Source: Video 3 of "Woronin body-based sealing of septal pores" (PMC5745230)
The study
The authors review what is known about Woronin bodies, peroxisome-derived organelles with a core of the protein Hex1 that lie near the pored cross-walls (septa) between hyphal cells, and ask what could make them move.

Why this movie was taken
It shows live Woronin bodies at one septum of the wheat pathogen Zymoseptoria tritici in a laser-wounding experiment. Woronin bodies are labelled with ZtHex1-GFP; the septum and cell edges with the plasma membrane marker mCherry-Sso1. No mutation or drug treatment is stated. Three panels show the same field: left, a grey channel that matches Hex1; middle, a grey channel that matches Sso1; right, the merge (Hex1 green, Sso1 red). The upper cell is labelled "Intact cell", the lower "Injured cell". The clock shows seconds and milliseconds, from 00.000 to 09.922; many file frames are repeats. The moment of the laser pulse is not stated. Scale bar 2 µm.

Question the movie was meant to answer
What, if anything, happens to the Woronin bodies and the septum when the cell on one side is wounded?

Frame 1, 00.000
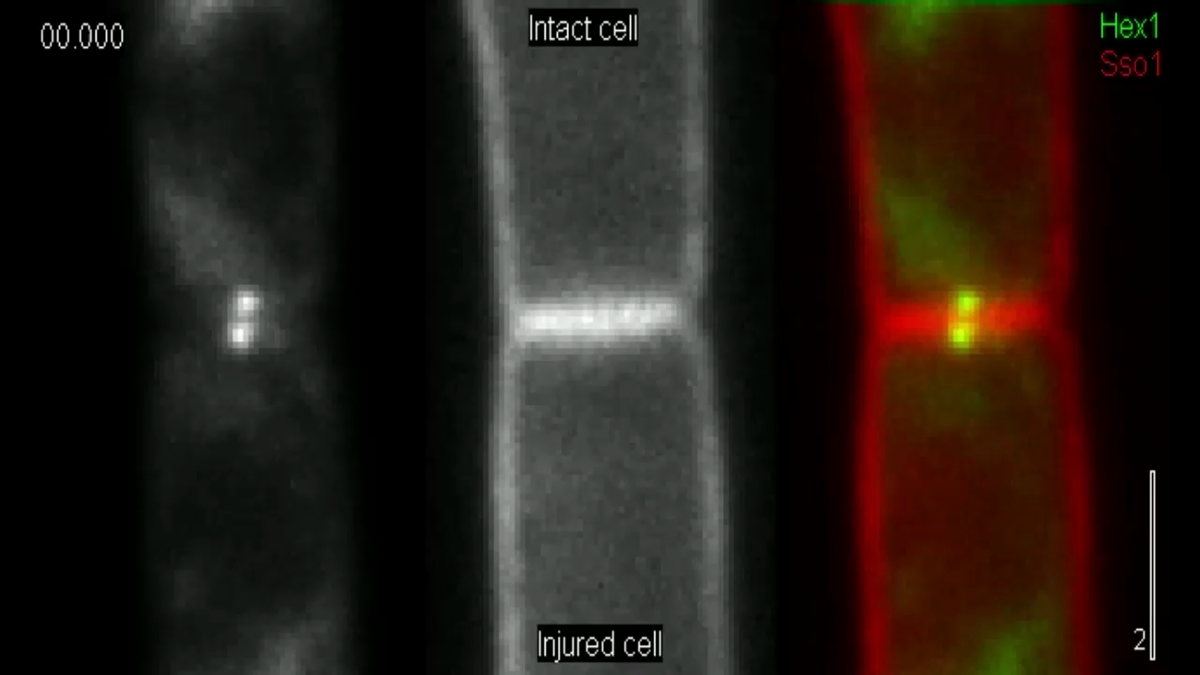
Two neighbouring cells of a *Zymoseptoria tritici* hypha meet here at a septum, a cross-wall lined by plasma membrane on both faces. A central pore, only about 41 nm wide in electron micrographs of this species (PMC5656841), lets cytoplasm pass, which means that one wound could drain its neighbours too. Woronin bodies, dense organelles with a Hex1 core, wait near the pore, in many species held by tethers, and can plug it. Wounding the lower cell tests whether they move, how fast, and from which side, and whether the septum itself yields when one cell loses turgor.

The junction still looks like that of two intact cells. Sso1 outlines both cells without a visible break and marks a nearly straight septum, brightest there probably because two membranes lie close together. Two compact Hex1 spots, about 0.32 µm apart, flank the middle of the septum, one toward each cell. Each spot, called a Woronin body here for short, is probably a cluster: electron microscopy counts three to four bodies per side, and paired spots mark septa judged open, single central ones plugged septa (PMC5656841). An open pore is therefore likely here, though unresolved. Fainter, diffuse Hex1 deeper in the cells may be out-of-focus organelles or unassembled protein. Whether the laser has already fired cannot be told from this frame.

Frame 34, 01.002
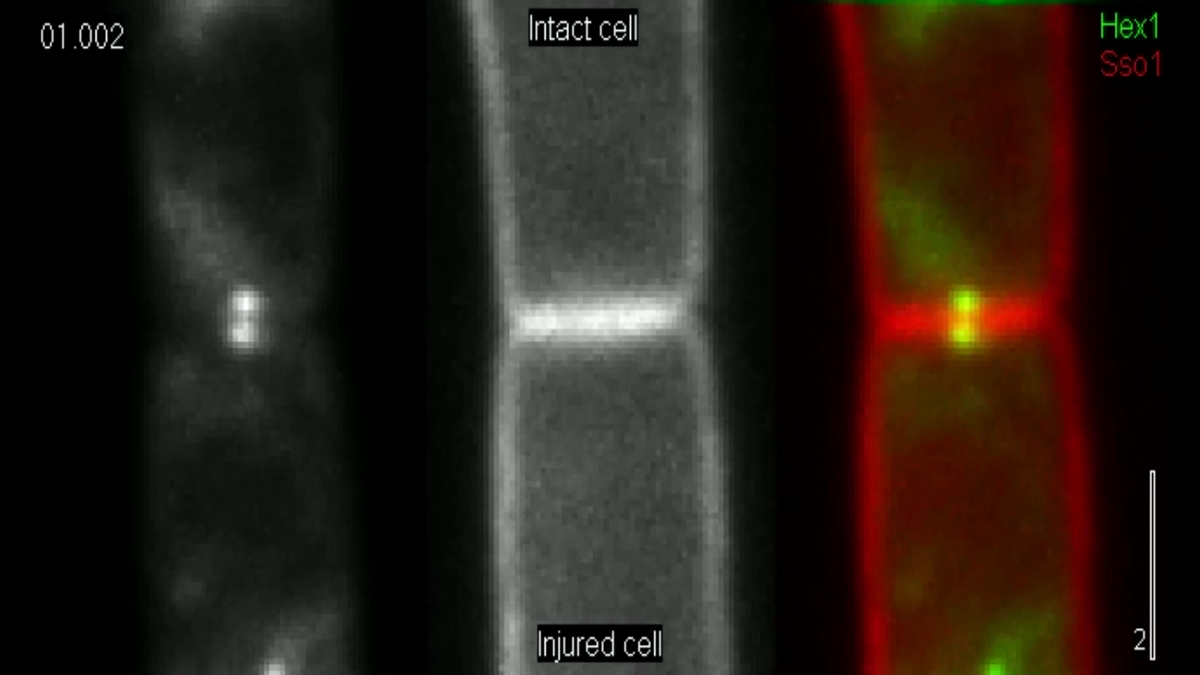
The septum and its Woronin bodies show no wound response in this first second: two Hex1 spots still flank the middle of the cross-wall, one toward each cell. They jitter by less than about 0.1 µm, and the dimming of the lower spot partly recovers, as expected for slight tilting or focus drift. A freely diffusing organelle this small would probably wander farther in a second, so this steadiness fits bodies held near the pore by tethers, as known from other ascomycetes, though crowding could also confine them.

Sso1 still outlines both cells, and the septum stays nearly straight, so there is no sign yet of a pressure difference large enough to bend it or of cytoplasm sweeping the bodies through. A bright Hex1 spot has come into view deep in the lower cell; it may be another Woronin body or a peroxisome drifting into focus, and one appearance does not show directed flow. The lower cell probably remains unwounded or has not yet lost much turgor.

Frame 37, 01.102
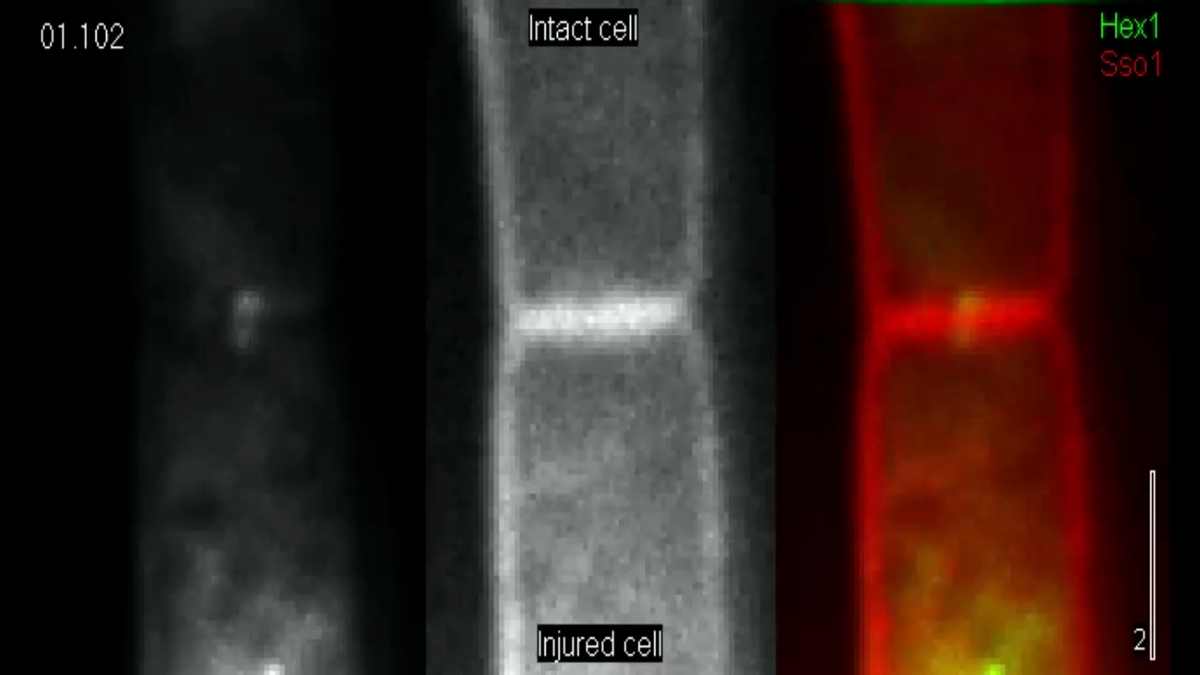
The injured cell has probably just been hit by the laser. Within about 0.1 s its interior brightens in both the Hex1 and Sso1 channels, most strongly deep in the cell, away from the septum. Two differently tagged proteins would hardly accumulate together this fast, so the glow is more likely laser-excited cell fluorescence or stray laser light than Hex1 or Sso1 moving there. A 200 ms pulse at 405 nm was used to rupture cells of this species in a related study (PMC5656841), which would suit such a flash. Its patchiness probably reflects organelles.

The septum has not yet responded: it stays nearly straight, and Sso1 still outlines both cells, so no membrane rupture or turgor loss is visible here. Both Woronin bodies keep their places flanking the mid-septum. They and the intact cell's diffuse Hex1 look dimmer together, but each frame is scaled to its brightest point, now the glow in the injured cell, so this is no loss of Hex1: the intact cell's diffuse signal keeps its ratio to its own Woronin body. Only the injured-side body dims further, by roughly half relative to its partner, through a slight tilt, a focus shift or bleaching. Neither body has visibly been swept through or into the pore.

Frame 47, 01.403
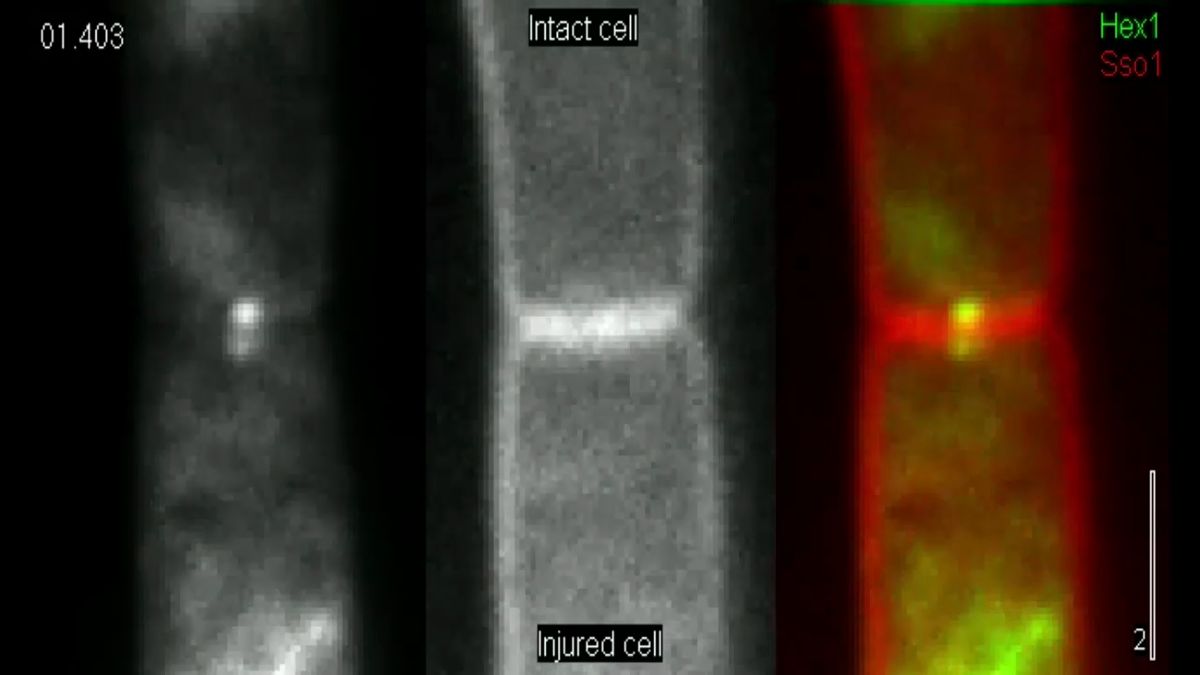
The injured cell's laser-linked glow is dying away, and the cross-wall may be starting to feel a pressure difference. Compared with the intact cell's Hex1, the glow deep in the injured cell falls by about half within 0.3 s, and its Sso1-channel haze weakens against the septum, which supports a brief optical effect over proteins moving inward. As the glow loosens its hold on the display range, both Woronin bodies and the intact cell's Hex1 look brighter again; their proportions have hardly changed, so this is no biological recovery. The injured-side body remains the fainter of the two.

The septum and both bodies shift together by roughly 0.05-0.1 µm toward the injured cell. That is the direction expected if this cell is losing turgor, but slight drift of the hypha would look much the same, and no clear bulge has formed. The bodies keep their spacing across the septum, about 0.33 µm, so cytoplasm has not visibly swept either one through the pore. Deep in the injured cell, a bright streak persists in the Hex1 channel; it may be Hex1-containing organelles or laser-damaged, autofluorescent material.

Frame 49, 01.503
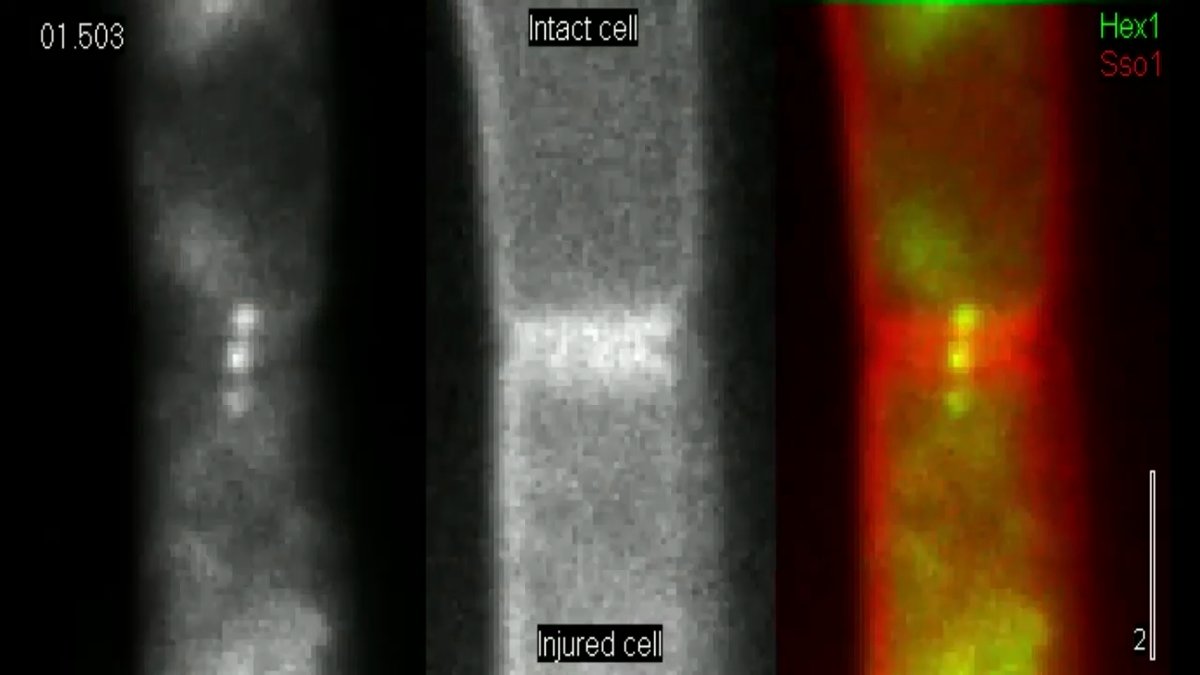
The injured cell is probably losing turgor abruptly now, and its junction with the intact cell is being pulled or pushed toward it. Within 0.1 s the Sso1-marked septum broadens from roughly 0.4 to 0.75 µm, mostly toward the injured cell. The broadening runs across nearly the whole cross-wall, so it fits the junction shifting or tilting during the exposure better than a central bulge. Blurred side membranes and a slight shift of the intact cell's diffuse Hex1 in the same direction also suggest that the hypha itself moves, perhaps as the wounded cell shortens.

Hex1 now forms three spots in a line along the hypha, but this need not mean a third Woronin body. Two bodies caught before and after a jump of about 0.4 µm could overlap to give the brightest, middle spot. A Woronin body entering focus, or one being moved away from the septum, remains possible. This supports the pressure response I suggested earlier, but pore plugging is not yet visible.

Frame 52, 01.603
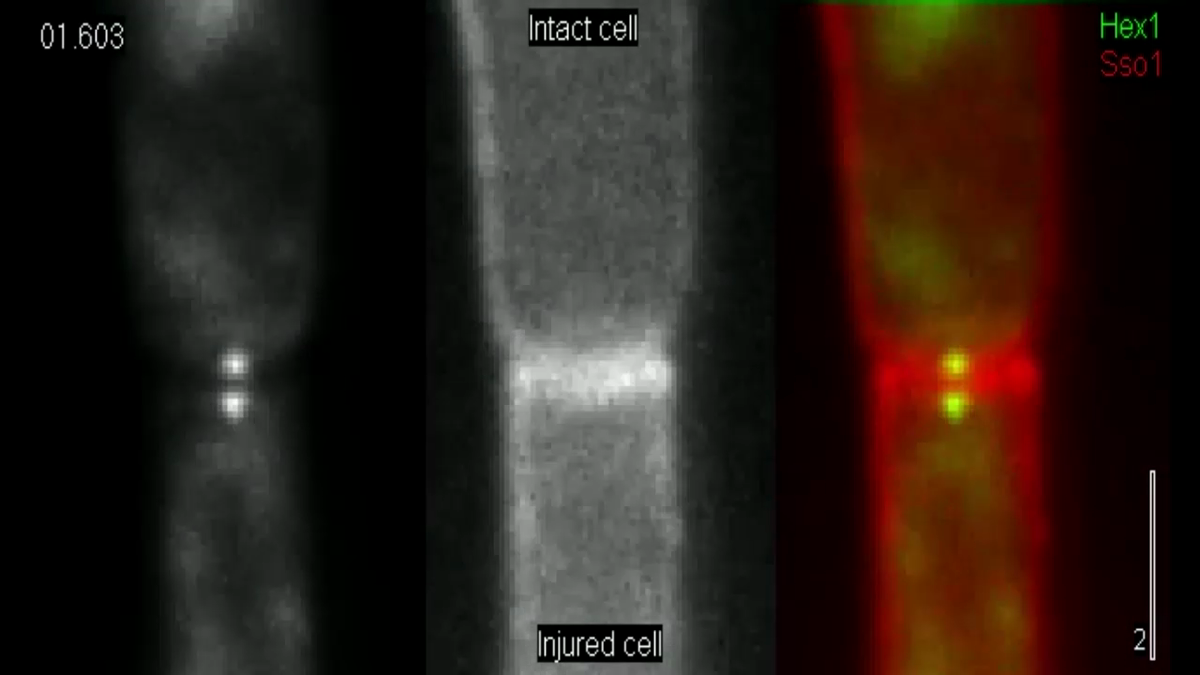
The injured cell has now visibly lost turgor, while the intact cell seems to keep most of its own. Sso1 shows the injured cell narrowing by roughly a fifth, as expected when an elastic wall is no longer stretched from inside, while the intact cell keeps its width. The intact cell's end looks rounded, and the septum, sharp again, lies about 0.3 µm farther toward the injured cell than in the blurred frame, and about 0.6 µm from its unwounded place. It bows slightly that way, consistent with higher pressure on the intact side. Shortening of the wounded cell probably adds to this shift.

Only two Hex1 spots remain, so the three spots were most likely two Woronin bodies imaged before and after a jump. Both travelled with the septum, but not quite equally: their spacing has grown from about 0.33 to 0.43 µm. The intact-side body now lies deeper within the Sso1 band, while the injured-side body sits at the band's far edge. That is what one would expect if the intact cell's bodies were driven to the pore and those opposite nudged outward but held, probably by tethers, though a broader, bowed septum could contribute. Plugging itself is not resolved.

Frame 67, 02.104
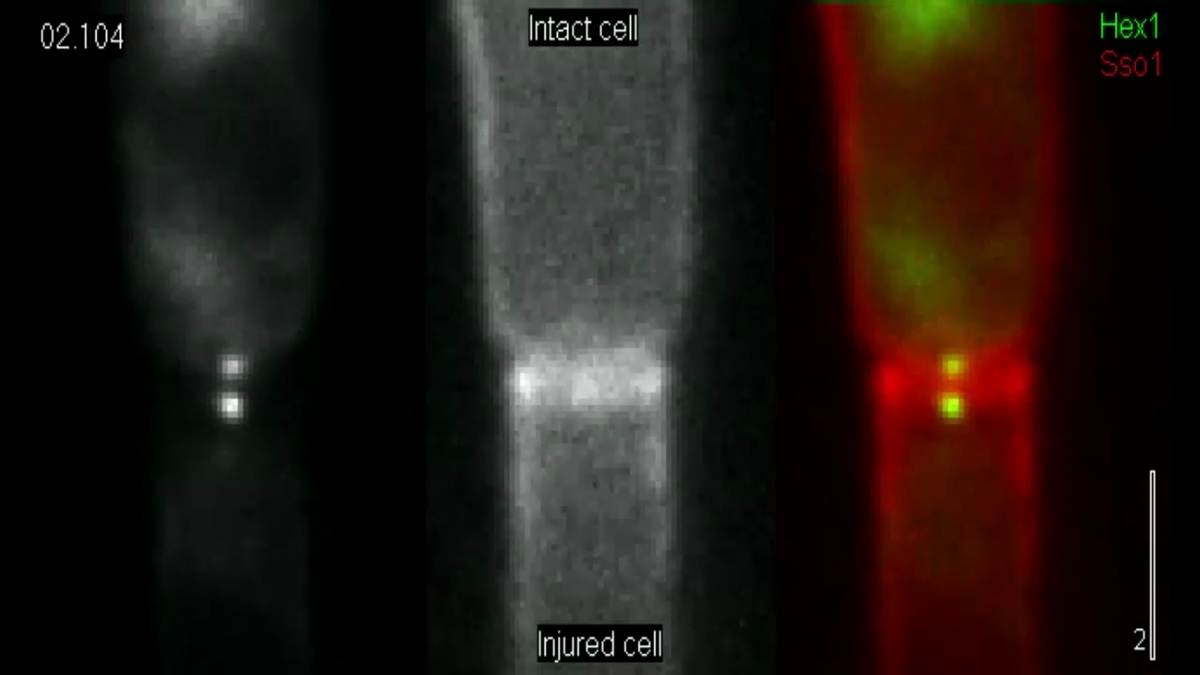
The injured cell is now probably emptying toward its wound, while the intact cell holds its contents. A dark oval in its Hex1 signal, perhaps a vacuole, slides roughly 0.9 µm away from the septum within about 0.3 s, and the haze next to the septum then thins until the injured cell's diffuse Hex1, at first as bright as the intact cell's, is less than half of it. Cytoplasm draining through an unseen breach would do this. Bleaching fits poorly, because the intact cell's Hex1 persists; defocus could contribute.

Turgor loss was abrupt, but drainage is slower. The injured cell narrows only a further 7% or so, and the intact cell keeps its width and rounded end, so flow through the pore is probably strongly restricted.

The injured-side Woronin body gives a little during the fastest outflow. The bodies separate from about 0.43 to 0.47 µm by 01.8 s, then close to 0.42 µm as the flow eases, mainly because the injured-side body springs back toward the septum. A stretchy tether would behave like this, although flexing of the septum could contribute. The intact-side body dims relative to its partner but stays within the septal membrane signal, where it, or an unresolved companion, may already plug the pore.

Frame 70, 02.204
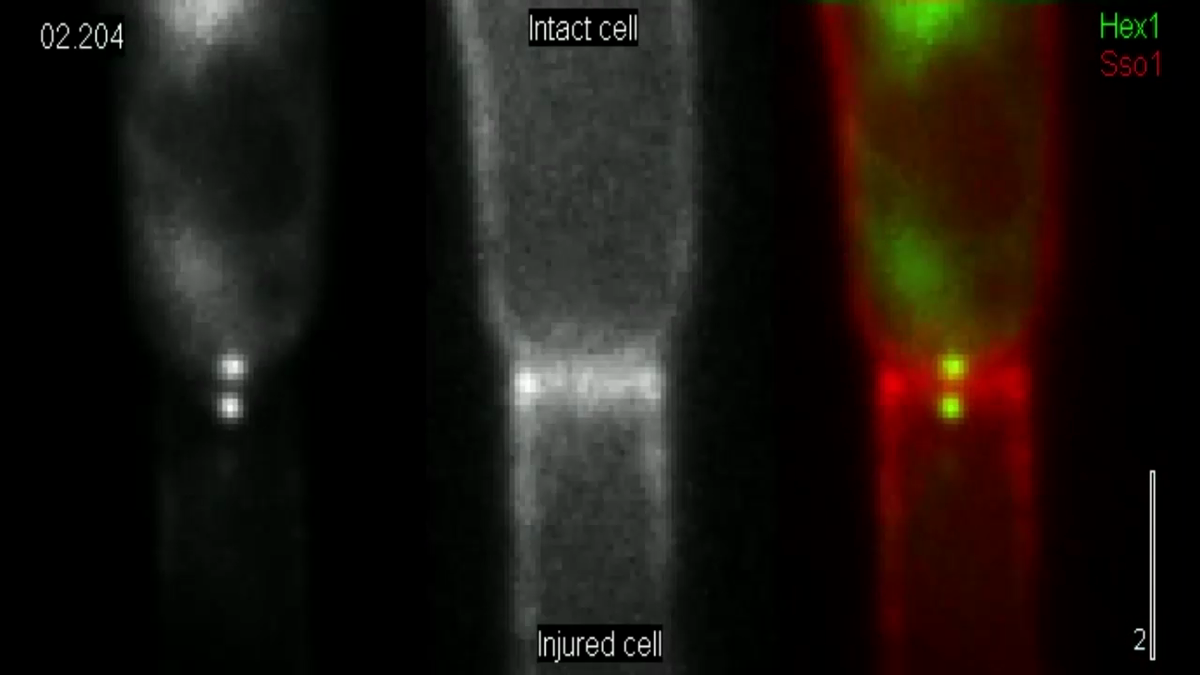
The sealed-off state seems to be holding: the intact cell keeps its contents while the injured cell stays slack and loses more. In this 0.1 s the injured cell's diffuse Hex1 falls by about half relative to the intact cell's, and that contrast fits continued drainage on the wounded side only better than simple bleaching. The intact cell's Hex1 looks brighter, but each frame is scaled to its brightest point, here the injured-side Woronin body, so a small dimming of that body would lift everything else; no new protein is implied. The Sso1 haze inside both cells dims as well, so it cannot be read as cytoplasm lost from either.

The septum and cell widths change by only a few percent, so the mechanical collapse has nearly paused. The two main Woronin bodies stay about 0.42 µm apart. A third, very faint Hex1 spot, emerging as the haze clears, lies about 0.6 µm beyond the injured-side body and is slowly moving away from the septum. It may be a single Woronin body carried off by the outflow, or another Hex1-containing organelle. The main cluster stays put, which fits tethering or lodging, but these frames cannot show which body blocks the pore.

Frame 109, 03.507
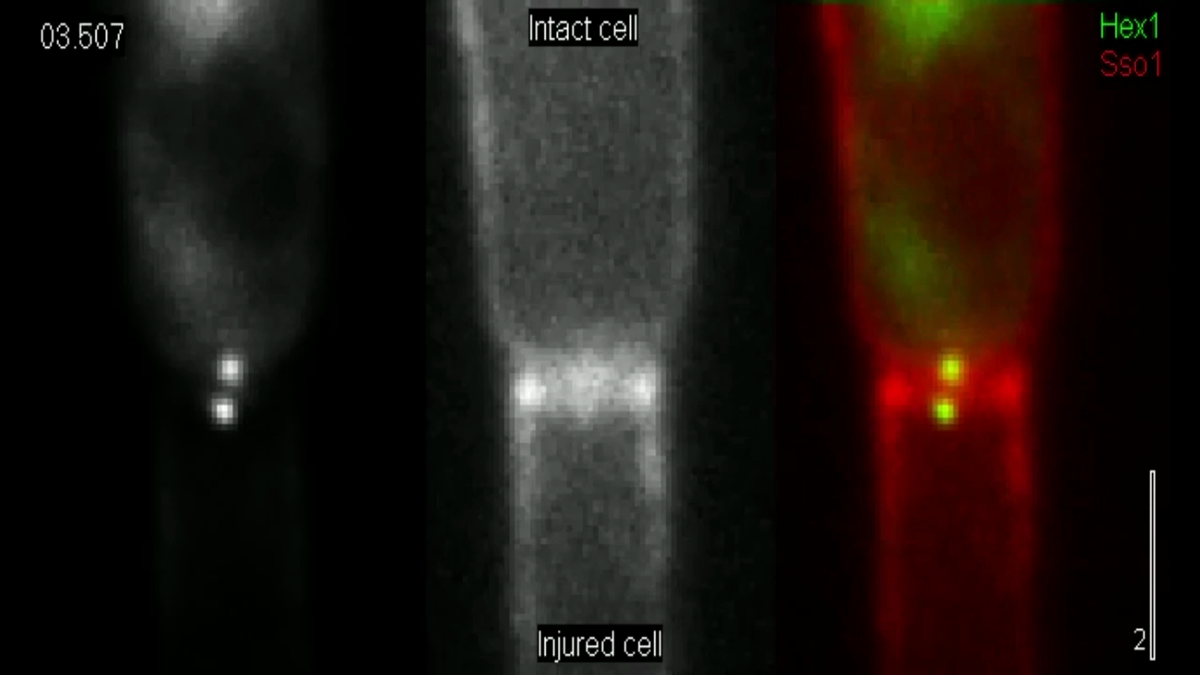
The septum is holding as a barrier: over 1.3 s the intact cell keeps its width and rounded end, while the slack injured cell loses nearly all its remaining diffuse Hex1, falling from about a fifth to about 6% of the intact cell's level. Drainage there is almost complete. The intact cell's Hex1 dims relative to the Woronin bodies and partly recovers, so this is more likely focus change than leakage.

The cross-wall itself hardly yields. The Sso1 band grows slightly broader and less even, but its middle and its bright rims creep toward the injured cell by similar amounts, less than 0.1 µm, so the junction as a whole is settling rather than the septum bowing farther.

Both main Woronin bodies persist about 0.43 µm apart. The injured-side body drifts sideways by roughly 0.05 µm from about 2.6 s, so it has a little play but stays attached or lodged. The faint third Hex1 spot moves only slightly farther from the septum and fades by about 2.7 s, dispersing or leaving focus. Neither main body visibly moves farther into the pore, so a plug set during the abrupt collapse remains an inference from the intact cell's retained shape.

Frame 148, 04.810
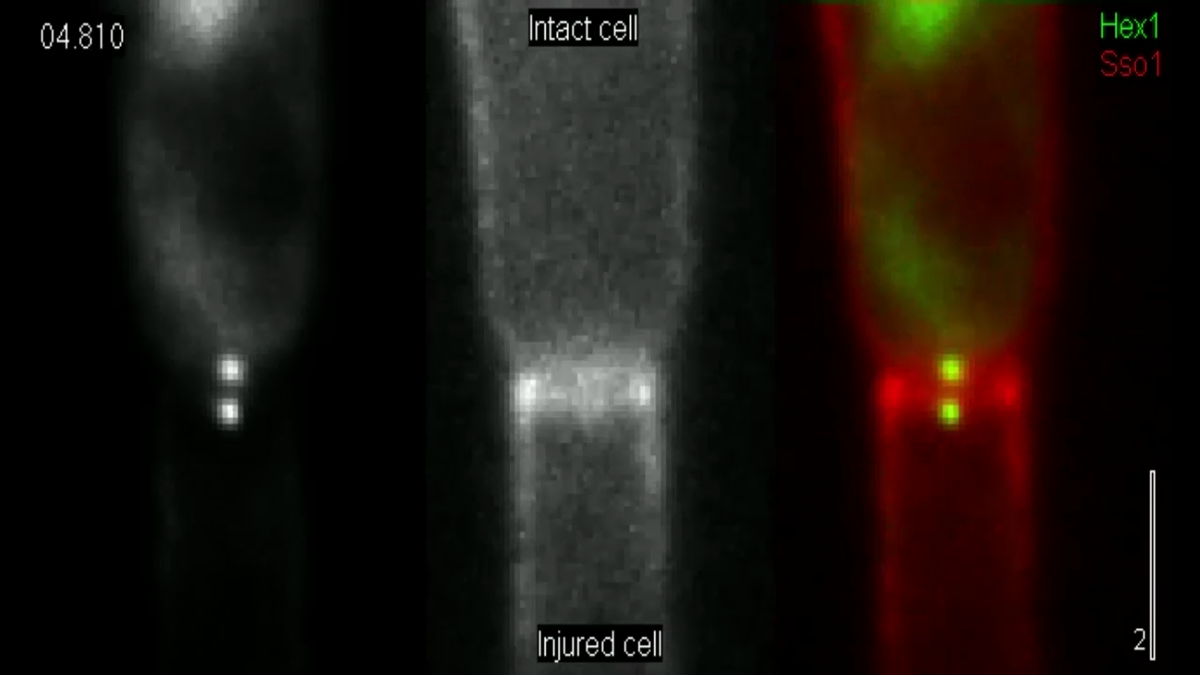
The wounded junction has settled into a steady state: the intact cell stays turgid beside a slack, almost Hex1-free neighbour. Its width, rounded end and diffuse Hex1 persist for another 1.3 s, so any leak through the pore must be small. Hex1 shifts gently around a dark region, probably a vacuole, but shows no sustained stream toward the septum.

The injured-side Woronin body reverses its sideways drift, moving about 0.05 µm back toward line with the intact-side body, which stays put; their spacing remains roughly 0.44 µm. This small, reversible play fits a flexible tether or a loosely seated body, though slight septal tilt could contribute. Neither body visibly moves farther into the pore.

The middle of the Sso1 band fluctuates without bowing progressively farther, and its injured-side edge now looks flatter. The septum therefore seems to bear the remaining pressure difference. The mid-septal Sso1 dims slightly relative to the rims, probably through bleaching or focus change.

